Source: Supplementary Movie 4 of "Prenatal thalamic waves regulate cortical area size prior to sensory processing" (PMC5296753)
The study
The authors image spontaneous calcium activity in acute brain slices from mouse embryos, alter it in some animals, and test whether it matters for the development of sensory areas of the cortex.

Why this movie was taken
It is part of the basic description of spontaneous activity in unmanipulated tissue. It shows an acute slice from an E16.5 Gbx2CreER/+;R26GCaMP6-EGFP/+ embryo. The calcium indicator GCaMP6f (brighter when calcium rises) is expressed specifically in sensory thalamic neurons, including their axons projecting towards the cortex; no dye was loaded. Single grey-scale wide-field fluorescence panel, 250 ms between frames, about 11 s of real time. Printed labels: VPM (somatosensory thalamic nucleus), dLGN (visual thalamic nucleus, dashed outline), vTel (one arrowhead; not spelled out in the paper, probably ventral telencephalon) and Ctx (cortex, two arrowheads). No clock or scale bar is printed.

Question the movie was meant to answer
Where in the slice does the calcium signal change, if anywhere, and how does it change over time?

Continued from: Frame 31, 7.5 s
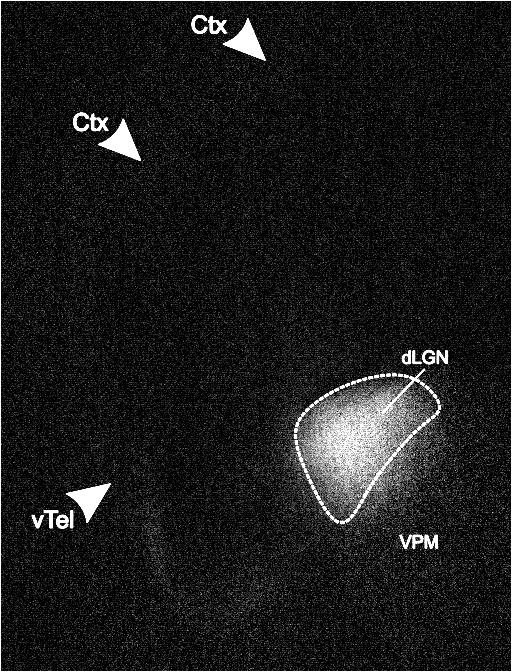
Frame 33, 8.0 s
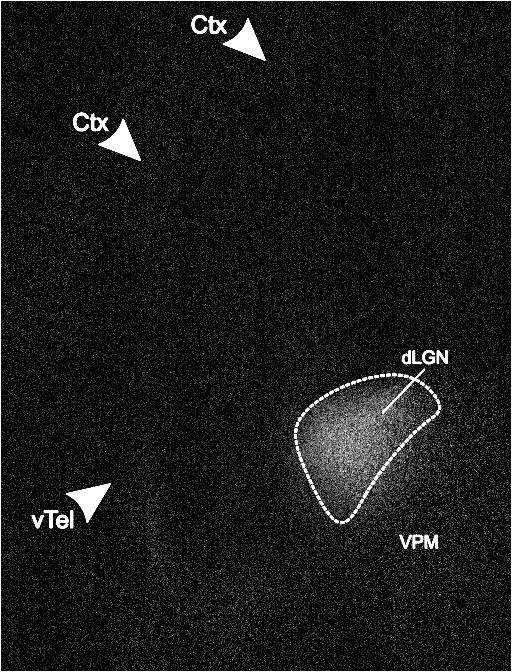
Visual thalamic neurons are in the final phase of recovery, probably with little firing left, and calcium is falling throughout the dLGN. Its signal drops by about half over this half second, with a clear step down in each frame. In mouse visual cortex GCaMP6f fluorescence falls by half in roughly 0.14 to 0.35 s (PMC4177405), so the indicator alone probably does not set this pace; slower clearance of a large calcium load, cooler slice conditions or a little residual firing could each stretch it.

The residual peak stays near the middle of the nucleus and fades without shifting, as expected when many cells pump out calcium in parallel. The spill across the VPM-facing border fades along with the core, which favours scattered dLGN light over lingering VPM activity.

The axons keep only a trace below vTel, close to the noise, and nothing is detectable toward cortex. No neurons have restarted in the VPM, where the wave passed several seconds ago; they may be refractory or simply lack a new trigger.

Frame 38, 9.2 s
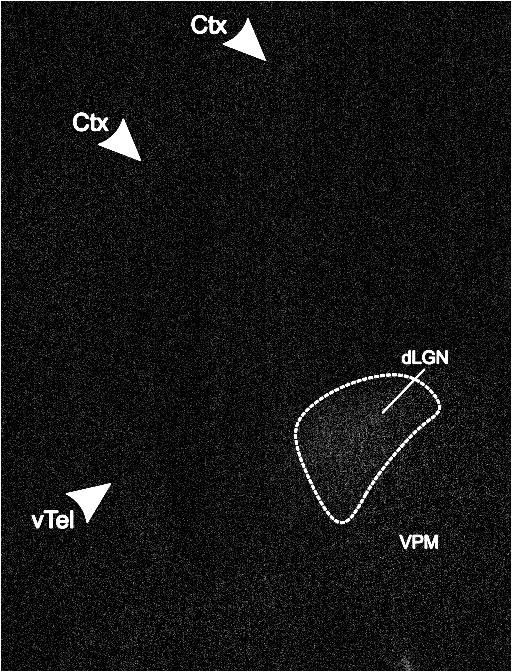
Visual thalamic neurons have almost finished recovering: over this interval the dLGN signal falls frame by frame to a faint residue just above noise, still halving about every half second. That steady rate, and a glow that fades in place with no retreating edge, are expected if firing has ended and pumps and exchangers are returning calcium to rest in many cells at once. The spill over the VPM-facing border disappears along with it, which supports scattered dLGN light as its source. The last axonal trace below vTel is also lost in the noise within about half a second, so no output toward cortex is detectable.

A small, separate signal appears well deep to the VPM label, at the edge of the field. It is just detectable at 8.2 s, strong from 8.5 to 9.0 s and weaker by 9.2 s, and it stays in one place. That makes a brief local discharge of one or a few labelled cells or axons more likely than a drifting particle, though its cropped position leaves its identity open. Neighbouring tissue a short way toward the VPM, which the wave had crossed about five seconds before, does not respond. The VPM itself has not restarted.

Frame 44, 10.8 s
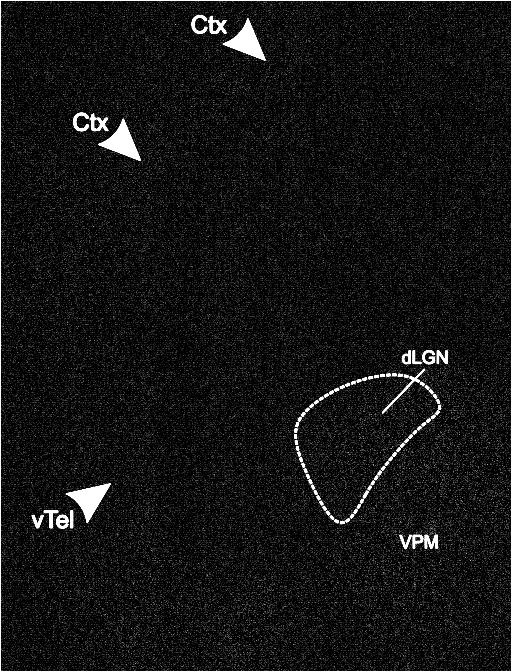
The sensory thalamus has returned to rest. The dLGN signal is barely above noise by 10 s and indistinguishable from it by the end of this interval, fading in place as visual thalamic neurons finish clearing calcium. Vigorous firing is now unlikely, though sparse spikes would be missed. The axons stay silent through vTel to cortex. The faint graininess left around the VPM matches the level seen before the wave, so it is probably resting indicator and not a new event.

The small signal deep to the VPM also fades without moving, halving in about half a second as the dLGN did, which favours a brief local calcium rise over a drifting particle. It recruited no visible neighbours, so not every local discharge need become a wave.

The movie thus captures one complete wave, from a focus deep to the VPM label, across the VPM and through the dLGN, with axonal activity reaching the cortical wall. Because the slice is cut off from eyes and whiskers, sense organs did not trigger it. Such waves could coordinate future touch and visual pathways before sensation, but this recording cannot show that role or how often waves recur.

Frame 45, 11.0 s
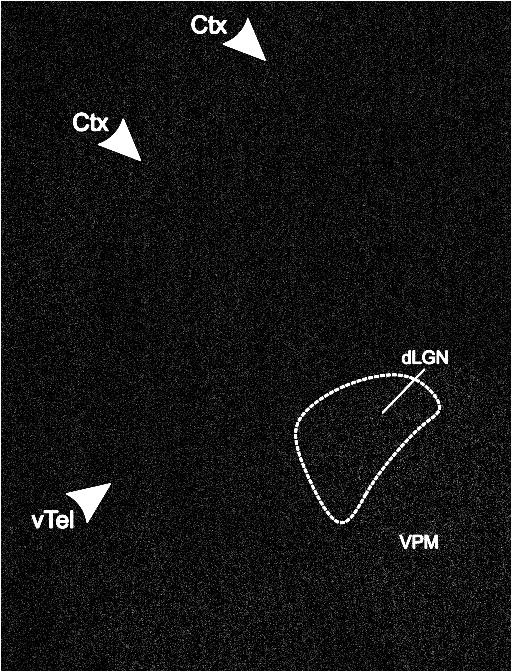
The sensory thalamus stays at rest, with no visible change over this quarter second. The VPM, the dLGN and the axon path through vTel to both cortical arrowheads all remain at the noise level. The faint graininess around the VPM has not grown into a focus and is no stronger than before the wave, which suits leftover resting fluorescence better than the start of a second wave.

VPM neurons have now gone roughly five seconds without visibly restarting, although most of their calcium signal had cleared by then. Cells in a coupled network that had simply been waiting for a neighbour to fire could have been re-excited while the dLGN was still active, yet no wave returned. That suits a refractory period behind the front, probably from inactivated channels, potassium currents or depleted transmitter, but a missing trigger would look the same. The clip ends too soon to show how long this silence lasts.

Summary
Sensory thalamic neurons in this slice produced one spontaneous wave and sent its activity along their axons toward cortex. From rest, a group deep to the VPM label raised calcium at about 1.0 s. By 2.5 s the rise was travelling, probably as each neuron excited neighbours through gap junctions or synapses. Axonal calcium emerged at 2.8 s near vTel and near cortex together, was clear by 3.0 s and had passed the lower Ctx arrowhead by 3.5 s, brightening without a visible front, as spikes carried down axons would. The wave met the dLGN border near 4.0 s, entered by 4.2 s and filled the nucleus by about 5.0 s, while VPM neurons were already recovering. Axonal calcium peaked near the thalamus at about 5.0 s and then fell. VPM tissue recovered in the order it was recruited. The dLGN instead dimmed largely in place, edges first, halving about every half second, probably as firing ended and pumps and exchangers cleared calcium; little was left by 10 s. The thalamus stayed at rest to 11.0 s. The wave needed no eyes or whiskers, but its developmental role is untested here.

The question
The movie answers this clearly for the thalamus and partly for the axons. Calcium rises in a moving band that starts deep to the VPM label, crosses the VPM and fills the dLGN: the patch is in the VPM at 3.5 s, mostly in the dLGN at 4.8 s and confined to a dLGN core at 7.0 s, with rest at 0.0 and 11.0 s. Thalamic axons are active through vTel and past the lower Ctx arrowhead, best at 3.5 s; from 4.0 s a faint band reaches perhaps three quarters of the way to the upper one, where no clear signal arrives. Display saturation hides amplitudes, background appears suppressed, and cortical cells lack indicator, so their response is unknown. One event cannot show how often waves occur.

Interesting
Axonal calcium at vTel shifts from an outer route at 3.5 s to inner strands by 4.8 s. In the cortical wall, signal short of the lower Ctx arrowhead fades from 4.0 s while the faint band beyond it holds to about 5.2 s. VPM and dLGN axons may carry the wave in sequence to separate targets, as their different cortical targets in mouse embryos would predict (PMC2672616). I am fairly sure of both shifts, less of their source. Nucleus-restricted GCaMP or axon tracing would test it.

The wave entered the dLGN without a visible pause, and in dye-loaded slices of this study it crosses this border in both directions. Here it stopped at the dLGN's outer margin, where labelled tissue appears to end, but also on the side away from the telencephalon, within tissue that seems labelled. Coupling may span both nuclei and end at another boundary. I am fairly sure of the crossing, less of what stops the wave. Gap-junction or synaptic blockers, and a pan-neuronal indicator, would test it.

VPM neurons did not visibly restart while the dLGN was active, and a small discharge deep to the VPM at 8.2 to 9.5 s recruited no visible neighbours, although tissue beside it had joined the wave about five seconds before. A refractory period could explain both, but this is a guess from one event, and the small source is unidentified. Paired local stimulation at varied intervals, with longer recordings, would test it.

